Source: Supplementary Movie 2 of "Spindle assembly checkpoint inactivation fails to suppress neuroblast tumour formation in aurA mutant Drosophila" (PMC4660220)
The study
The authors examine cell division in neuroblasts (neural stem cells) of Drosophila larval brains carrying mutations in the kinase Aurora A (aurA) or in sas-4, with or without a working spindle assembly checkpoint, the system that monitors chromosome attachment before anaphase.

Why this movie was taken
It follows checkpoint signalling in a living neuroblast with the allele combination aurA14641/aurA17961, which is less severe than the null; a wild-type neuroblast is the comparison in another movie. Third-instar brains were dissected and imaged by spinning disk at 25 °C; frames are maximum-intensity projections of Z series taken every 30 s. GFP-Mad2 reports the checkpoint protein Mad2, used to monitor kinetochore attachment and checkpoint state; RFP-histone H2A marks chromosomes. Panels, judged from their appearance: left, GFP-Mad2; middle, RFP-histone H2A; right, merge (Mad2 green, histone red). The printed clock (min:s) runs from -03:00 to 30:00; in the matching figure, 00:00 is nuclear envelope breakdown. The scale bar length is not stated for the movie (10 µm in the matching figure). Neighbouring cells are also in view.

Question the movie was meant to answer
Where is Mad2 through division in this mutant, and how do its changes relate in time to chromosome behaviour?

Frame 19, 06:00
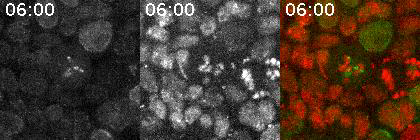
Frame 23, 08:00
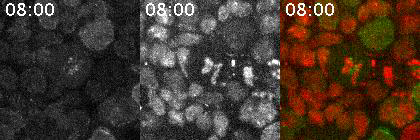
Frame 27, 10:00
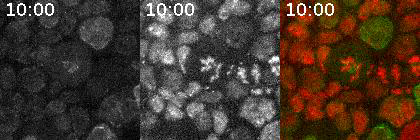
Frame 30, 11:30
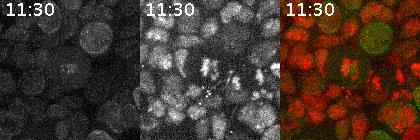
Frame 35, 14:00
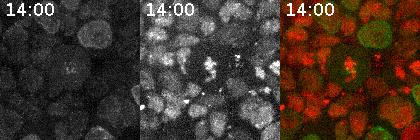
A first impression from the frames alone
Checkpoint signal decays in two phases: a long dimming of persistent foci, then abrupt clearance before anaphase. Seen: kinetochore Mad2 is brightest around 05:00-05:30. It then dims for over ten minutes while several foci remain, and disappears between about 18:00 and 19:30 as the plate narrows. Chromatin opens only at 21:30. Known: signal strength can be graded, and Mad2 leaves as microtubules attach. Inference: most kinetochores may sit in a partly attached state in which each holds little Mad2 yet together they restrain the APC/C. The last step looks switch-like and coincides with congression. Alternatively, each spot merges several kinetochores and the true number falls unseen.

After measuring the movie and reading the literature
Checkpoint signal falls, plateaus, then clears before anaphase
In the one fly neural stem cell with weak Aurora A that could be measured, the checkpoint protein Mad2 on the chromosomes falls to about a third of its peak, stays near that level for several minutes while the chromosomes line up, then largely clears over two to three minutes shortly before they separate.

First, what could not be tested: there is one GFP-Mad2 movie of this mutant, one cell, no kinetochore or microtubule marker and no cyclin B in the same cell. Whether the pattern recurs, and why it occurs, is open. The reader's mechanism, many kinetochores each holding little Mad2 and together restraining the APC/C, is untested.

What is seen, in 1 of 1 cell: Mad2, which marks kinetochores lacking proper attachment, stays near maximum from 2 to 5.5 minutes, falls to about 40% by 10-11 minutes, is flat to 15 minutes, dips and partly recovers, then clears from 17.5 minutes. The middle is a plateau rather than a long dimming. A plateau model was best in 5 of 5 measures, but barely so in one; surrogates agree. Against it, three measures still slope down over 10-17.5 minutes, and in one the late loss is no steeper than the early fall. Bleaching is too small to explain the shape.

The final loss is quick but graded: excess over same-cell cytosol runs 30, 22, 14, 11, 7, 5, 1 from 17:30 to 20:30, and a trace in the brightest pixels may last to 20:30. 'Switch-like' is not supported. Nor does it coincide with congression as a whole: the plate mainly formed between 11:30 and 13:30 with Mad2 flat; clearance accompanies only the last tightening.

Do kinetochores dim, or switch off within merged spots? Foci stay at 5.6 on average while brightness more than halves. Simulated dimming matched brightness, but its factor was chosen from the data, and it gave too few foci; drop-out fitted worse. Late foci overlap dim early ones, so all-or-none loss remains possible.

One wild-type cell loses its weaker signal by about 6-7 minutes with no visible plateau, on a noisier background.

The source already reports that the signal 'decreased slowly in intensity' during congression and disappeared before anaphase. Figure 3 plots durations, not intensities; Figure 4 concerns cyclin B; no supplementary legend describes Mad2 imaging. Graded signalling is cited for fly neuroblasts in PMC4058087, and Mad1 retention on aligned fly kinetochores in PMC5433843. Left as new: an intensity curve for one cell.

A side point to check: the Figure 3a row with anaphase at 21.5 minutes has Mad2 ending near 15.5, yet this cell keeps it through at least 19:00. If they are the same cell, which is my inference, its lag is overestimated; nothing follows for the other 21 cells.

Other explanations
(a) All-or-none loss inside spots that merge several kinetochores: peak spots range about 12-97 units and late spots (about 15-50) overlap the dimmer peak spots, so late foci could be single kinetochores at full brightness. Not excluded; 35%, can act together with partial attachment.
(b) Early fall by corona shedding/streaming; streaming is described in fly neuroblasts (PMC4058087). No streams recognised here, contrast poor. 15% for the early phase.
(c) Slow silencing after attachment: PP1-87B depletion in fly S2 cells keeps Mad1 on aligned kinetochores despite stable attachment. Fits Mad2 remaining after plate formation; untested in aurA. 20%.
(d) Bleaching, focus or display artefact: under 5% for the overall shape; about 50% for the 16:00-16:30 dip.
(e) One smooth decay cut off by a detection floor: disfavoured in this cell by un-thresholded measures and surrogates, but the disc measure barely separates a plateau from an exponential with a late cut-off. One cell cannot set the kinetics of the genotype.
Probabilities overlap because a-c are not mutually exclusive.

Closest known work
Nearest opened: PMC4660220 (source): slow Mad2 decrease and loss before anaphase in this very cell and genotype. New here: an intensity curve for 1 cell, with a plateau during plate formation and a graded 2-3 min clearance.
PMC4058087 (opened, passages): GFP-Mad2 in living fly neuroblasts lacking Cenp-meta; Mad2 persists on unaligned kinetochores into anaphase with slow cyclin B loss; cites Collin 2013 and Dick & Gerlich 2013 for a response graded by number of unattached kinetochores and their Mad2 level. Same system and graded idea; other gene, Mad2 stays on polar chromosomes.
PMC5433843 (opened, passages): fly S2 cells; Fig. 1B legend describes Mad1-EGFP kinetochore levels over mitosis, retained on aligned kinetochores with metaphase delay after PP1-87B loss. Other gene, marker and cell type; figure itself not viewed.
PMC7196887 (opened, passages): human kinetochore occupancy and tension sensors; only its reference list was used for Collin 2013, Aravamudhan 2015, Etemad 2019, none of which was opened.
PMC4169584: search abstract only; SAC proteins displaced on attachment.
PMC7292645, PMC5949338: opened by word search, nothing relevant found. Search covers titles/abstracts of open papers only, so absence is weak.

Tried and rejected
First chromatin-tracked spot count failed: the mask drifted and the noise estimate was inflated; replaced by a fixed disc. Thresholded sums replaced by un-thresholded measures. Plate width against Mad2: rho 0.87 over 5-20:30 but 0.41 (P 0.11) over 10-17:30, so mostly shared trend. Dimming and drop-out simulations: neither reproduced the number of foci, and the dimming factor was chosen from the data. Cyclin B in the hypomorph movie declines gradually from about 14 min and faster after 24 (fixed box), but it is another cell and cannot be aligned to Mad2. A control script failed and was rerun. My first draft said no plate signal exceeded cytosol after 19:00; a check shows the top pixels slightly do until 20:30, now corrected.

